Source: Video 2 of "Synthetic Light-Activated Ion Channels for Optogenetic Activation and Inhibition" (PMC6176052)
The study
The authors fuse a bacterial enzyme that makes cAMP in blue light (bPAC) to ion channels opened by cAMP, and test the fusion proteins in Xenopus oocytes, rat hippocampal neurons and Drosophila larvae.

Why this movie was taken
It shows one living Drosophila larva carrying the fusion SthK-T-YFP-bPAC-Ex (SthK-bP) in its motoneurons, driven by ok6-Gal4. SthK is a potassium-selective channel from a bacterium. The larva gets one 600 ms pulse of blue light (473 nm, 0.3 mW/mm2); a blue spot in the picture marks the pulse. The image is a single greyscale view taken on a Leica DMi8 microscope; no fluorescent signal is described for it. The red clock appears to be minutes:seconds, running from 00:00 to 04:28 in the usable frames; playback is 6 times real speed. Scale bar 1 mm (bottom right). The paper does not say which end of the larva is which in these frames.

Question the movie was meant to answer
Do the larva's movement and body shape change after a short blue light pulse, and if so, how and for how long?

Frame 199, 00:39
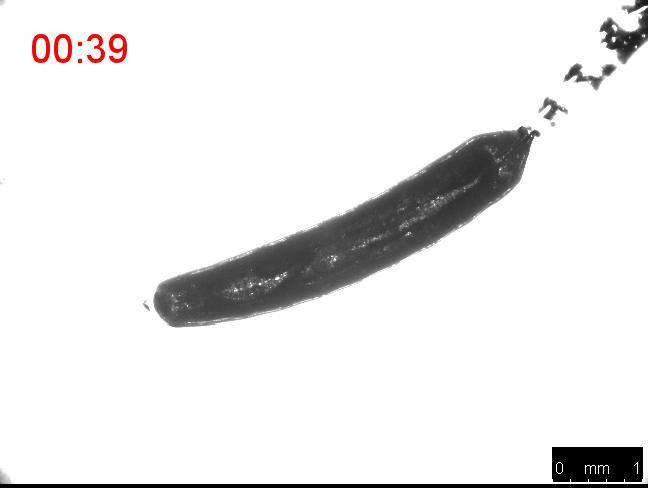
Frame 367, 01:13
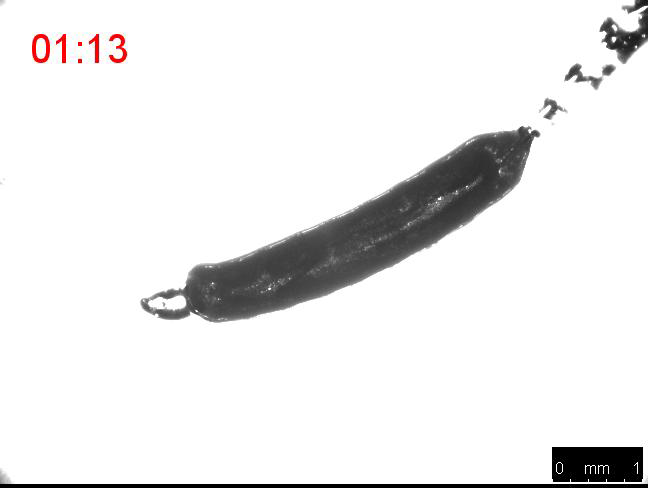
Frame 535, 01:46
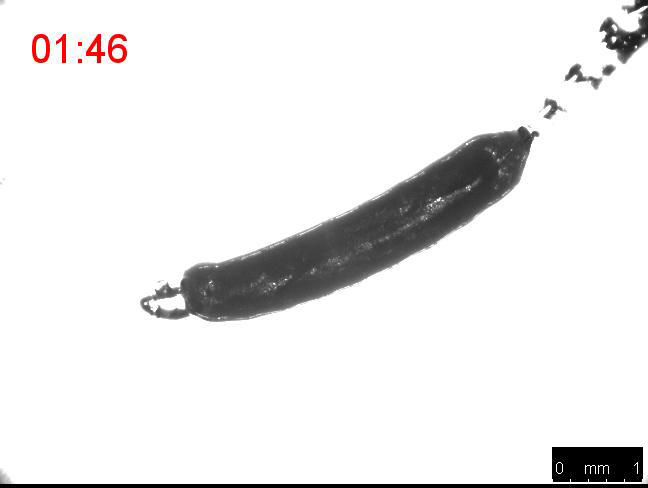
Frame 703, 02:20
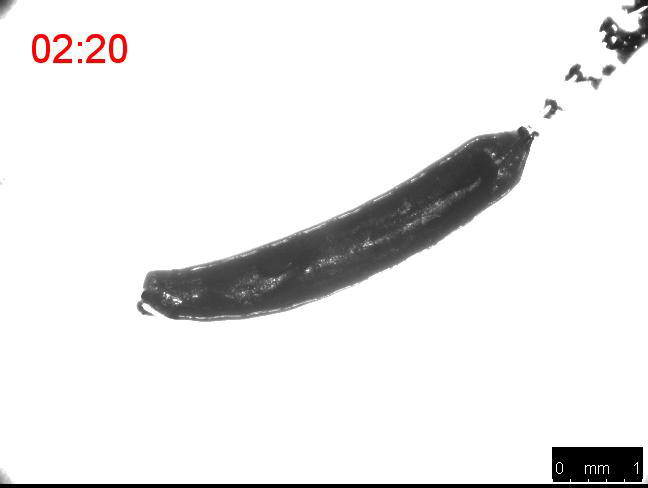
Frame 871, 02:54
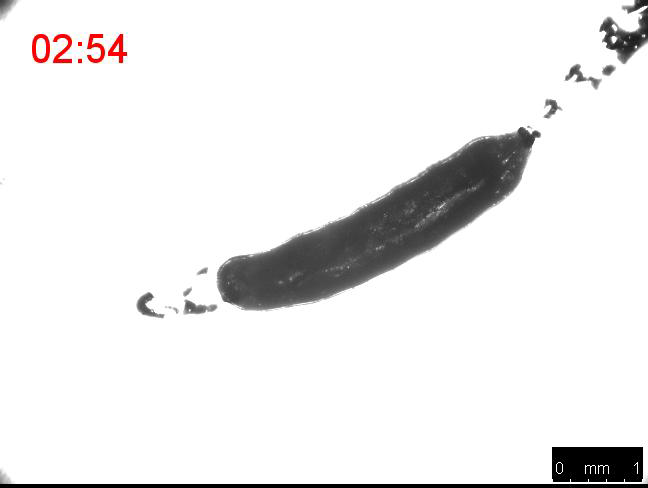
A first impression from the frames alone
Head output returns about two minutes before the tail moves. Seen: the head is still only from about 00:47 to 01:00, withdraws repeatedly from 01:07, and the tail first shifts near 03:03. A uniform rise and fall of cAMP in all motoneurons would more simply predict recovery along the whole body at about the same time. Inference: anterior motoneurons may carry less SthK-bP, clear cAMP faster or receive stronger drive. Alternatively, some head muscles may be driven by neurons outside the ok6-Gal4 pattern, or the tail may be held by the fluid film. Recovery may therefore map segmental differences in expression or excitability.

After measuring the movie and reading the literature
Paralysed larva moves its head before its tail
After a brief flash silences a fly larva's motor neurons, the head starts moving almost two minutes before the tail in the one filmed close up, and in a second movie the head end twitched while the tail end stayed nearly steady in 12 of 12 larvae; why is not tested.

What could not be tested comes first: there is no nerve recording, no segment-by-segment staining and no control-larva movie, so the cause of the delay is open.

In Video 2 a larva whose motor neurons carry a cAMP-opened potassium channel gets one 0.6 s pulse. Crawling stops within seconds and the tail parks. The head keeps making small withdrawals, is truly still only at about 47-60 s on the clock, and withdraws strongly from 67 s. The tail tip leaves its place at about 180 s. The stillness is not a frozen clip. The reported delay of nearly two minutes is confirmed in this one larva.

Between these times motion spreads broadly backwards: front at 67-71 s, anterior third near 137 s, mid-body 150-158 s, rear 156-181 s. The order is not strict; several neighbouring positions are reversed. One of five windows before 182 s shows a clean head-to-tail wave; clear tail-to-head waves, the direction of forward crawling, appear at 180-198 s as the tail is freed.

In Video 4, same genotype on agarose, the head end jitters (0.70-1.41 px) while the tail end stays near noise (0.18-0.28 px) at 130-330 s after the pulse in 12 of 12 larvae; head calls for two bent larvae are weak. Onset tests are less uniform: a sustained shift came first at the head in 9 of 12 and at the tail in 3; brightness change gave 9 head, 2 ties, 1 tail, and a head-middle-tail order in only 3. So greater head activity during recovery repeats; strict head-first onset mostly does; a graded spread is shown only in Video 2. Video 1, with the depolarising fusion, is partial support: its tail also moved early. Video 3 was not scored.

The paper reports whole-animal velocity and length only, and its staining does not compare segments. The nearest opened paper shows that isolated cords make anterior-restricted activity and posterior-starting forward waves. What is left as new is the order of return after silencing.

I favour weak returning output showing first through the free, separately driven head (about 50%, inferred). A gradient of channel dose, clearance or excitability (20%), poor driver coverage of head neurons (15%) and adhesion of the tail (10%) remain. The premise that uniform cAMP decay predicts simultaneous movement is unsafe, because body parts may need different output to move. Deciding test: record anterior and posterior nerves of one cord after a pulse, with YFP measured per segment, and film unlit larvae for the normal head-to-tail difference.

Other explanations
1. Real head-to-tail gradient of SthK-bP dose, cAMP clearance or excitability (about 20%). For: in Video 2 the head stops last and restarts first, and the spread is broadly graded. Against: graded order only 3 of 12 in Video 4 (the uniform mid-body makes that test insensitive); Figure 6 shows no segment comparison.
2. Head motor neurons outside or weakly labelled by ok6-Gal4 (about 15%). For: weak head movement continues about 40 s after the tail stops; in Video 4 larva 8 the head jitters from early after the pulse with no clear silence. Against: full head silence at 47-60 s in Video 2.
3. Fluid film or adhesion holds the tail (about 10% as sole cause). For: the tail sits in trailed fluid; a soft body absorbs early contractions. Against: the same head/tail difference in 12 of 12 larvae on an agarose disc. Adhesion on agarose is not excluded, and it may contribute.
4. Tracking or frozen-frame artefact (under 2%): the same measures see tail motion before the pulse and after 180 s.
5. Uneven light along the cord (a few per cent): not tested.

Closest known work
Nearest opened: PMC4637366 (passages): isolated larval cord makes forward waves, backward waves usually starting in thorax, and asymmetric activity restricted to anterior segments. Same: anterior and posterior programmes are separable. Different: no silencing, no recovery. Left as new: head activity preceding tail release during recovery from motor-neuron silencing in the intact larva.
PMC6218482 (opened, passages): PAC plus SthK silencer with light-dose-dependent silent period; no body-region order in the passages returned.
Not opened, search entries only: PMC4446794 (regional exploratory network), PMC9018013 (anterior thoracic rhythm modules), PMC3156121 (head sweep and peristalsis as alternating programmes), PMC5383858 (OK6 ectopic activity).

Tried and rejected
A check returned nothing; rerun as a check. Patch displacement was unreliable in large contractions and one glossy band, so local texture change was used, which gave a broadly but not strictly ordered spread. Video 4 brightness onset: head first 9, tie 2, tail first 1 of 12; head-middle-tail order 3 of 12. Video 4 4-px shift: head first 9, tail first 3 of 12. A flutter threshold fired in only 2 of 12 larvae (4 and 8), so it was not used for timing. The jitter measure (12 of 12) was chosen after the onset tests gave mixed order; it shows more head activity in a window, not first onset. Tails of larvae 1, 2, 7 and 8 creep slowly from roughly 100-280 s. Projected body length is not used as true length. Searches found no report of a head-to-tail difference in OK6.

